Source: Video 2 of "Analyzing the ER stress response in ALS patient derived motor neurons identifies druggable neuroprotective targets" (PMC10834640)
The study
The authors differentiate human iPSCs into spinal motor neuron cultures, which also contain interneurons and a few glia, and expose them to chemicals that stress the endoplasmic reticulum (ER): thapsigargin (blocks the SERCA calcium pump) or tunicamycin (blocks N-linked glycosylation), with DMSO as vehicle control.

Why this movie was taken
Videos 1-3 are the live-imaging set for the stressor assay. The file has no descriptive caption; from file order this is probably 1 µM thapsigargin, but tunicamycin is possible and the treatment is not certain. The line is probably the healthy control 1016A. Single panel, phase contrast, no fluorescent marker, so motor neurons cannot be told from other cells. Nikon BioStation CT, 10x objective, cropped from a stitched well image. Cultures were imaged 6 days after plating, once before treatment, then every 6 h for 48 h; the file has 10 frames. No printed clock or scale bar.

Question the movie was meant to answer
What happens, if anything, to the cell bodies and neurites over time after the medium is changed to treatment medium, and in what order?

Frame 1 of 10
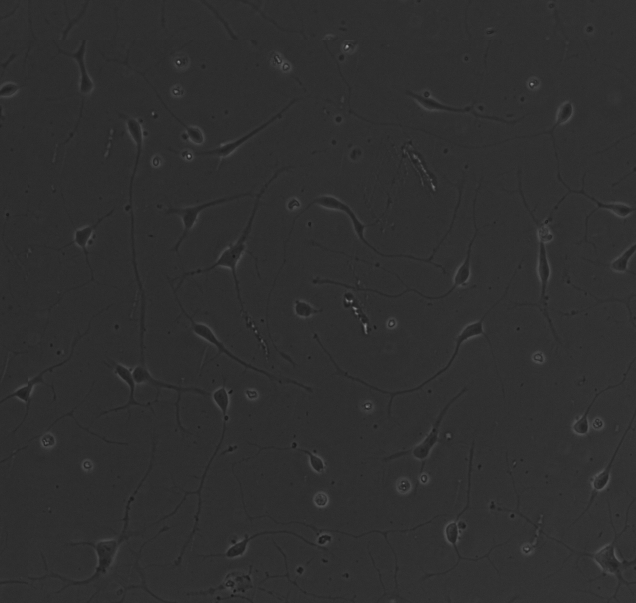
These are human iPSC-derived spinal neurons six days after plating, and in this frame, presumably the pre-treatment baseline, most are alive and well attached. Their cell bodies lie flat and spindle-shaped or multipolar, with smooth outlines, and they send out long tapering neurites, some branching and several reaching neighbours. Phase contrast cannot separate motor neurons from interneurons, and some of the broader cells could be glia.

Each neurite is supported by microtubules and supplied from the soma, where the ER folds the membrane and secreted proteins that the arbor needs. The ER also runs into the neurites as a calcium store, filled by SERCA. Thapsigargin, the probable treatment, would empty that store; tunicamycin would instead block N-glycosylation. Either would load the ER with misfolded protein and engage the unfolded protein response, which in other cells first slows translation and, if unresolved, leads to apoptosis. The test is whether neurites or somata fail first.

The culture already contains some loss: small round refractile bodies, probably dead cells left from plating or early attrition, and a few granular, beaded remnants. Only damage beyond this background, in cells now intact, could be attributed to the treatment, and without a control in view even that needs caution.

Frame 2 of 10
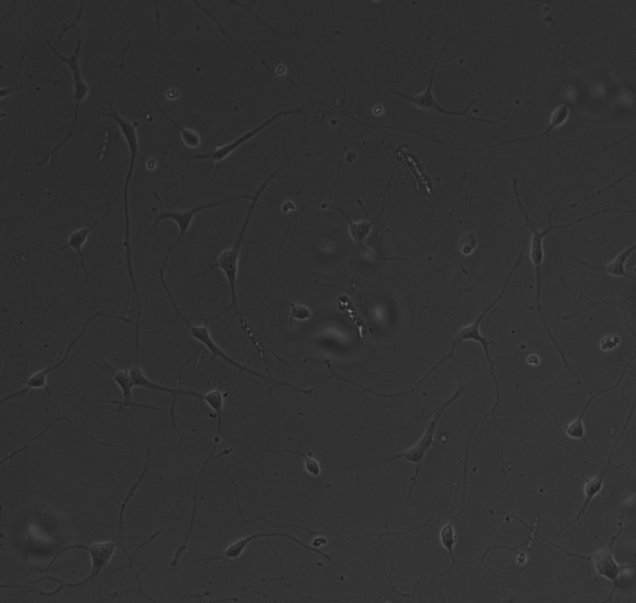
Most neurons survive this interval, which probably includes the medium change, and they are still remodelling their arbors. The multipolar neuron in the lower right-centre turns a faint, thin process into a sturdy neurite that now runs alongside the ascending neurite of the cell below it. Another, left of centre, now reaches the neuron beneath it. Such growth needs working microtubules, adhesion and membrane supply, so any ER stress has not yet stopped outgrowth across the culture; cells may be drawing on existing proteins and membrane.

Losses are local. Right of centre, one neuron with long neurites has become a rounded, ghost-like body, its arbor largely gone and only faint remnants left. Near the right edge, a branched neuron has disappeared, having died or detached. A central neuron has lost much of its long neurite but keeps a spread soma with new processes, so it is remodelling or retracting. Early toxicity, handling and background attrition could each explain these losses. Many loose round bodies are gone, probably washed away, so their decline is not recovery.

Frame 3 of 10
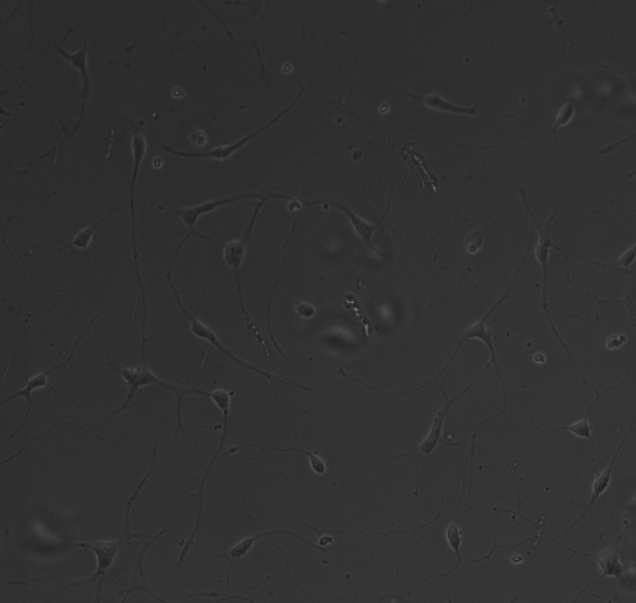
Neurite withdrawal now affects several neurons that still have intact cell bodies, even as others make new contacts, so retraction and outgrowth run together. The branched neuron near the top has become a spindle with one blunt stump, and the right-hand multipolar neuron has lost its two long outward branches while keeping its ascending and descending neurites. Left of centre, a pyramidal neuron has rounded its soma, although its main neurites and some fine side processes remain attached. The lost branches leave no obvious beading, which fits retraction better than fragmentation. ER stress could cause this by cutting membrane and adhesion-protein supply or, with thapsigargin, by disturbing calcium control of the cytoskeleton; ordinary remodelling remains possible.

Death is still sparse: the oval neuron in the upper left has become a granular, refractile body and lost its long process, probably by apoptosis.

Growth has not stopped. The cell right of lower centre extends a longer, thin process that now reaches its neighbour's descending neurite, and the central neuron's neurite now lines up with those from its left, though contact does not prove a synapse.

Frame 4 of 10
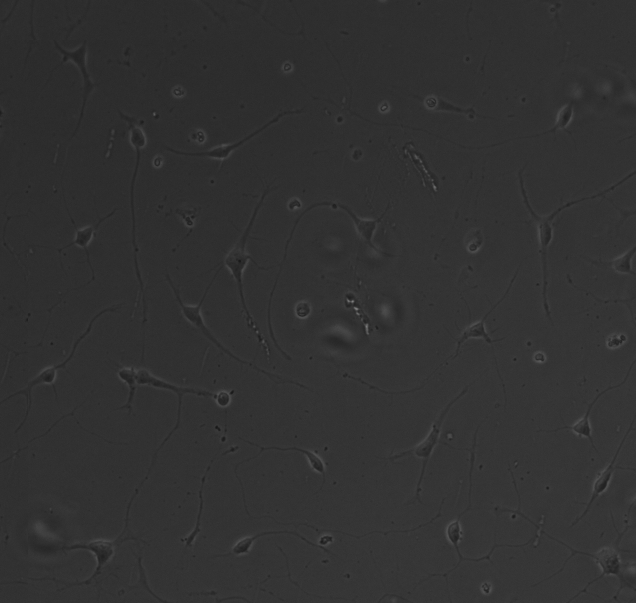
Death is now reaching cell bodies that were intact one frame ago, while surviving neighbours still rebuild their processes. Left of centre, the neuron bridging several neighbours has collapsed into granular fragments, consistent with apoptosis, and the neuron below it has lost its long neurite toward that cell and now bears two shorter processes. Lower down, another soma has shrunk to a refractile sphere; its descending neurite has broken away near the soma and is already beaded, although the far stretch still lies in place. Soma and neurite thus fail within the same interval there. The spindle near the top now has a refractile, rounded soma beside its stump, and a compact cell near the centre has become a granular sphere.

The branched neuron right of centre still has a flat soma and sprouts fine spikes, but its neurites are thinning: its descending neurite has shortened and no longer reaches the cell below, while the long leftward one still lies along its full path. So there is no single order of failure yet.

The pyramidal neuron that had rounded has re-spread with longer side processes, and the right-hand multipolar neuron now has a long, thick branch, so I read their earlier changes as reversible remodelling. Unresolved ER stress could explain the deaths, with cells crossing the threshold at different times, but background attrition remains possible.

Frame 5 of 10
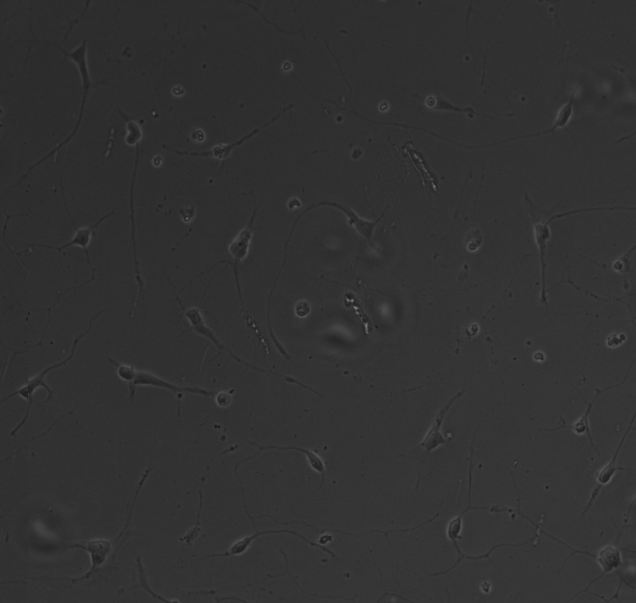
Neuronal death is spreading, and it takes different routes. In the upper left, the long spindle neuron's soma has shrunk into granular blebs, probably by apoptosis, while both its neurites still lie in place, now uneven and beaded; here the neurites outlast an intact soma. Right of centre, the branched neuron whose neurites had been thinning now has a shrunken, refractile soma, and its own long leftward neurite has broken into a row of fragments along its former path, which is degeneration in place rather than withdrawal. Two neurons near the right edge also have shrunken, refractile somata, with much of their processes still attached.

The pyramidal neuron has rounded again and withdrawn its upper neurite and rightward branches, though fine leftward processes persist, so its re-spreading was not lasting recovery. In the lower left, two joined cells have parted, each withdrawing its neurite to a shorter process.

Still, the top-left neuron lengthens its descending neurite. Unresolved ER stress would fit such uneven timing if cells differ in their tolerance, but without a control in view this remains an inference.

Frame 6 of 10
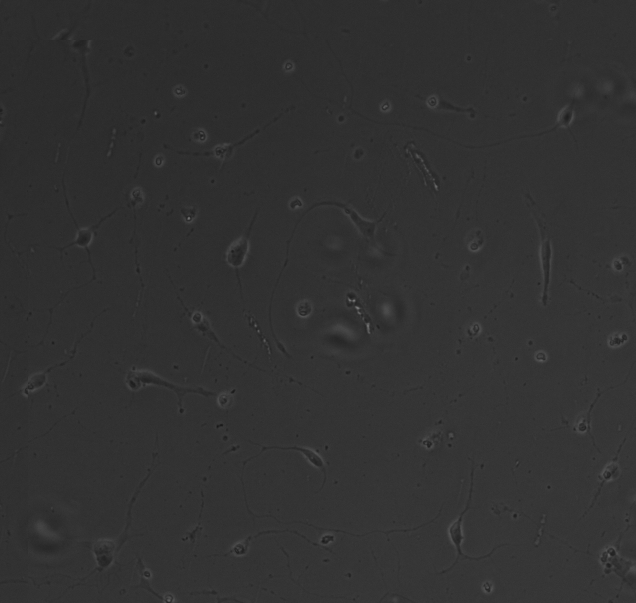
Death now outpaces remodelling: seven of 27 followed neurons, all with condensed or spread but intact somata one frame ago, fail in this one interval. The neuron right of lower centre collapses into granular fragments with little of its arbor left, and the one near the lower-right edge breaks into refractile blebs. In the upper left, the soma atop the long descending neurite becomes granular and sits two to three soma lengths farther down that neurite, which turns from smooth to beaded. Left of centre, another soma condenses to a refractile sphere while its thin, uneven neurites remain. Many dying somata thus shrink with neurites still attached, which then bead rather than withdraw, probably as transport and ion balance fail.

The top-left neuron reverses its growth: its descending neurite loses its distal half and its soma shifts upward, away from that neurite. A join between image tiles cuts across the soma, so its condition cannot be read. The right-hand multipolar neuron withdraws its long branch and survives as a spindle, and the curved-neurite cells at centre and lower centre persist.

This clustering fits unresolved ER stress crossing a death threshold and makes background attrition alone less convincing. CHOP, downstream of PERK, is one possible mediator but is unseen here; in cerebellar granule neurons a PERK inhibitor did not alter thapsigargin-induced death (PMC7343937).

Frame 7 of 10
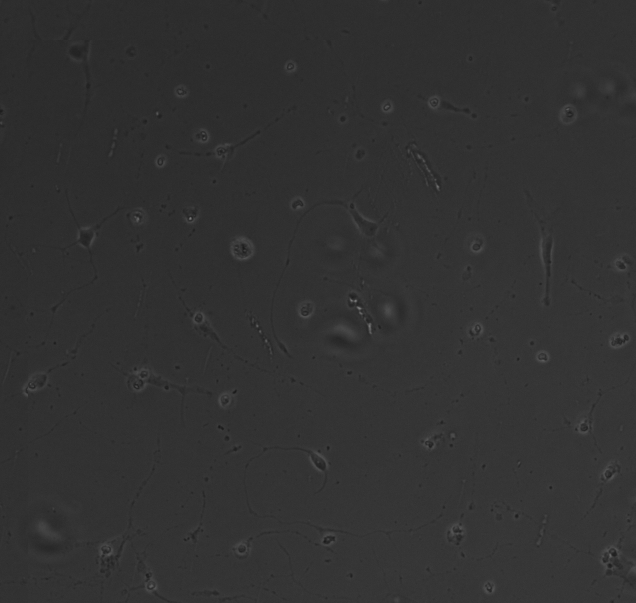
Death now takes several neurons that had kept their somata and main neurites, and most of them skip the long neurite-first decline. The right-hand neuron of the upper field rounds into a refractile sphere while its very long neurite is reduced to faint traces. The multipolar cell right of lower centre becomes a granular ball among broken remnants. Soma and arbor fail together within one interval, so their order cannot be resolved here. The pyramidal neuron left of centre, already rounded, loses both remaining processes and becomes a large blebbed sphere, probably in apoptosis. By contrast, the lower-left soma crumbles while its beaded neurite stays attached, and two adjoining somata left of centre condense into a pair of refractile spheres, leaving their shared process as a thin, ghost-like strand.

With six of 27 followed neurons failing here, the surge of the previous interval continues. The survivors, including the left multipolar neuron and both curved-neurite cells, keep largely continuous arbors, so tolerance differs, perhaps by cell type or ER capacity. The top-left soma has rounded but is still smooth, with its shortened neurite attached.

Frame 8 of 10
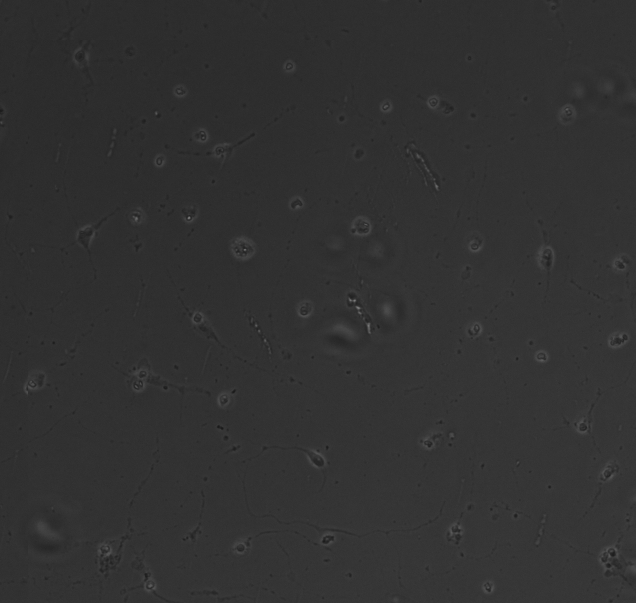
Even neurons that had held out are now failing, so their apparent tolerance looks more like delay than resistance. The central curved-neurite neuron, spread and smooth one frame ago, becomes a blebbed, refractile sphere, and its long neurite is reduced to faint, broken traces. That is consistent with apoptosis, but soma and neurite both fail within one interval, so their order is unresolved.

The right-hand spindle cell contracts into a compact, rounded soma with only thin processes. It had survived by withdrawing its branch, so here arbor loss clearly preceded somatic collapse. The top-left soma also becomes irregular as its neurite fades, while the left multipolar neuron keeps a spread soma but its neurites thin and its descending one breaks up.

The lower-centre neuron still has a smooth soma, though its curved neurite is thinning around the bend. Prolonged ER stress could starve these arbors of membrane and proteins before death signalling commits the soma, but phase contrast cannot show that pathway.

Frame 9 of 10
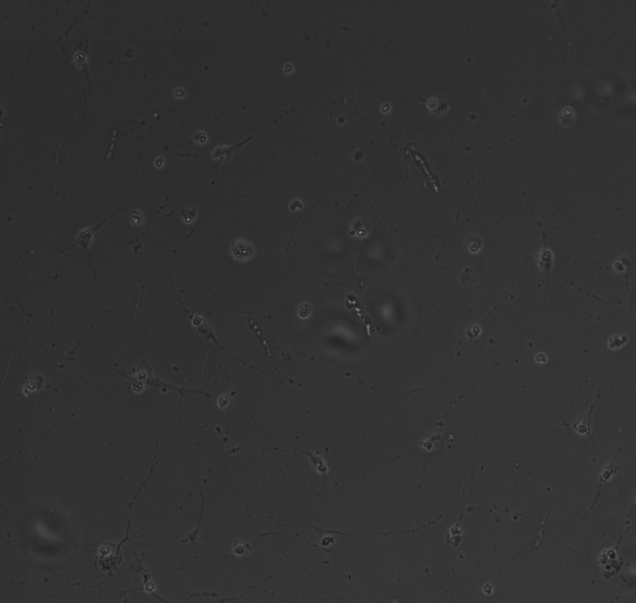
The culture is running out of intact neurons, so this interval brings the last few somatic failures and the breakdown of arbors already failing. The lower-centre neuron, one of the last with a smooth soma, now has a shrunken, granular cell body, probably apoptotic. Its neurite had already thinned at the bend and is now broken there, while the stretch nearest the soma persists. So here distal decline preceded visible somatic damage.

The left multipolar neuron follows the same order: its neurites thinned first, and now its soma has turned granular and partly refractile, although several thin processes still reach it. The top-left soma condenses into a small refractile sphere, completing its slow decline.

Below the lower-centre neuron, the long neurite passing the neighbouring soma breaks into separated pieces that stay along its former path, which indicates fragmentation rather than withdrawal. The central curved-neurite cell, already blebbed, fades around a compact bright remnant, perhaps as its membrane becomes leaky after apoptosis, and the already collapsed right-hand spindle hardly changes. Prolonged ER stress would fit this stepwise loss, but the death pathway remains unseen.

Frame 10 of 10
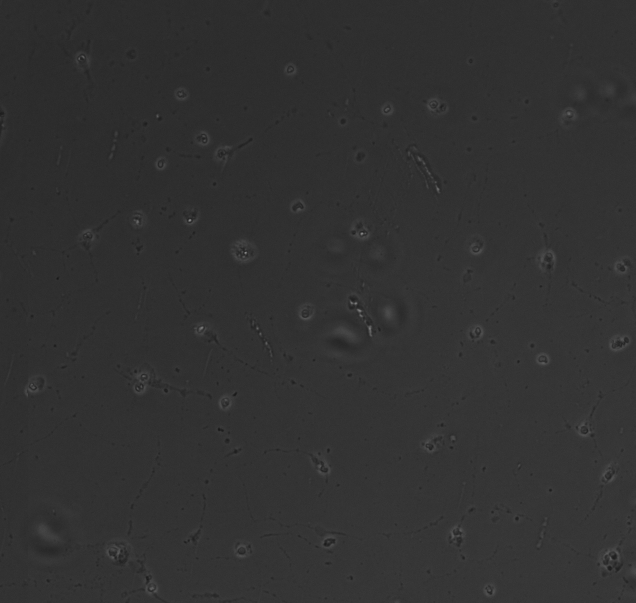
The culture ends with no followed soma still clearly intact, and the changes left are small movements and breakage of dead or dying remains. In the lower left, a soma that had already crumbled draws together into a rounder granular ball beside its neurite, and the thick neurite base that joined them disappears; the beaded distal stretch stays in place, so it was severed rather than withdrawn. The elongated neuron left of centre was already a refractile sphere; this body now slips a short way along its lower neurite and parts from the upper one, leaving a gap. Residual tension or loss of adhesion could move such bodies. The left multipolar neuron rounds up further, with its leftward process fainter but still traceable.

A small branched neuron near the right edge keeps its branched outline, but its soma is refractile and its processes uneven, so it is a remnant and not a survivor. Across the movie, outgrowth and retraction coexist first, somatic death then surges midway, and residual arbors fragment, but individual cells follow different orders. Unresolved ER stress fits this staggered loss. In companion Video 1, unlabelled but probably the vehicle control, most neurons keep spread somata and neurites to the end, which makes background attrition an unlikely explanation.

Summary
Human iPSC-derived spinal neurons depend on the soma and its ER for the proteins and membrane that maintain their neurites. Times assume frame 1 is pre-treatment, frame 2 about 0 h and 6 h per frame after that; no clock confirms this.

At first most neurons are spread and smooth, with some debris present, and they still extend neurites in frames 2-3 (0-6 h) while a few withdraw theirs or die. Of 27 somata followed from frame 2, one has failed by frame 3 and nine by frame 5 (18 h). Thirteen more shrink, bleb or become granular in frames 6-7 (24-30 h), and the last five fail in frames 8-9 (36-42 h). By frame 10 (48 h) none is clearly intact, among broken neurites.

Unresolved ER stress could produce this delayed, staggered loss, probably by apoptosis, but no pathway is visible.

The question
Largely answered for the population. After the medium change, neurons first keep remodelling, with growth and retraction side by side (frames 2-3). Somata then shrink and bleb in increasing numbers (frames 4-7). Some arbors bead from frame 4, and the rest fragment through frame 10. No single order holds within cells. Some somata collapse while neurites remain attached (frames 5-6); the right-hand spindle loses its branches before its soma rounds (frames 6-8); and the lower-centre and left multipolar neurons lose neurite integrity before their somata fail (frames 8-9). Others lose both within one 6 h interval. In Video 1, unlabelled but probably vehicle, most neurons survive and keep remodelling to frame 10, whereas in Video 3 most also collapse, so the loss here is probably due to the stressor. Which stressor was used, and which cells are motor neurons, cannot be told.

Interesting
First, some neurites outlast their somata by a day or more: the upper-left spindle's soma is refractile by frame 5, yet its beaded processes remain partly in place at frame 10, about 30 h later. Axon breakdown may run separately from somatic apoptosis, although caspase-3 can also activate SARM1 (PMC12846840), or these may be adhering remnants. The persistence is clear, the cause unknown. SARM1 inhibition with a live membrane or calcium reporter could test this.

Second, the soma atop the long descending neurite shifts down it two to three soma lengths between frames 5 and 6, about one more by frame 7, then stops. It is already granular when first seen displaced, so pulling by neurite tension as adhesion fails seems likelier than active migration. I am fairly sure of the displacement, not its cause. Imaging every few minutes with myosin II inhibition would help.

Third, neighbours die many hours apart; the lower-centre neuron stays smooth until frame 8. Tolerance may depend on cell type or ER capacity, or on chance. The spread is clear, its basis a guess. An HB9 reporter combined with CHOP or XBP1-splicing reporters, tracked beside vehicle, could separate these.

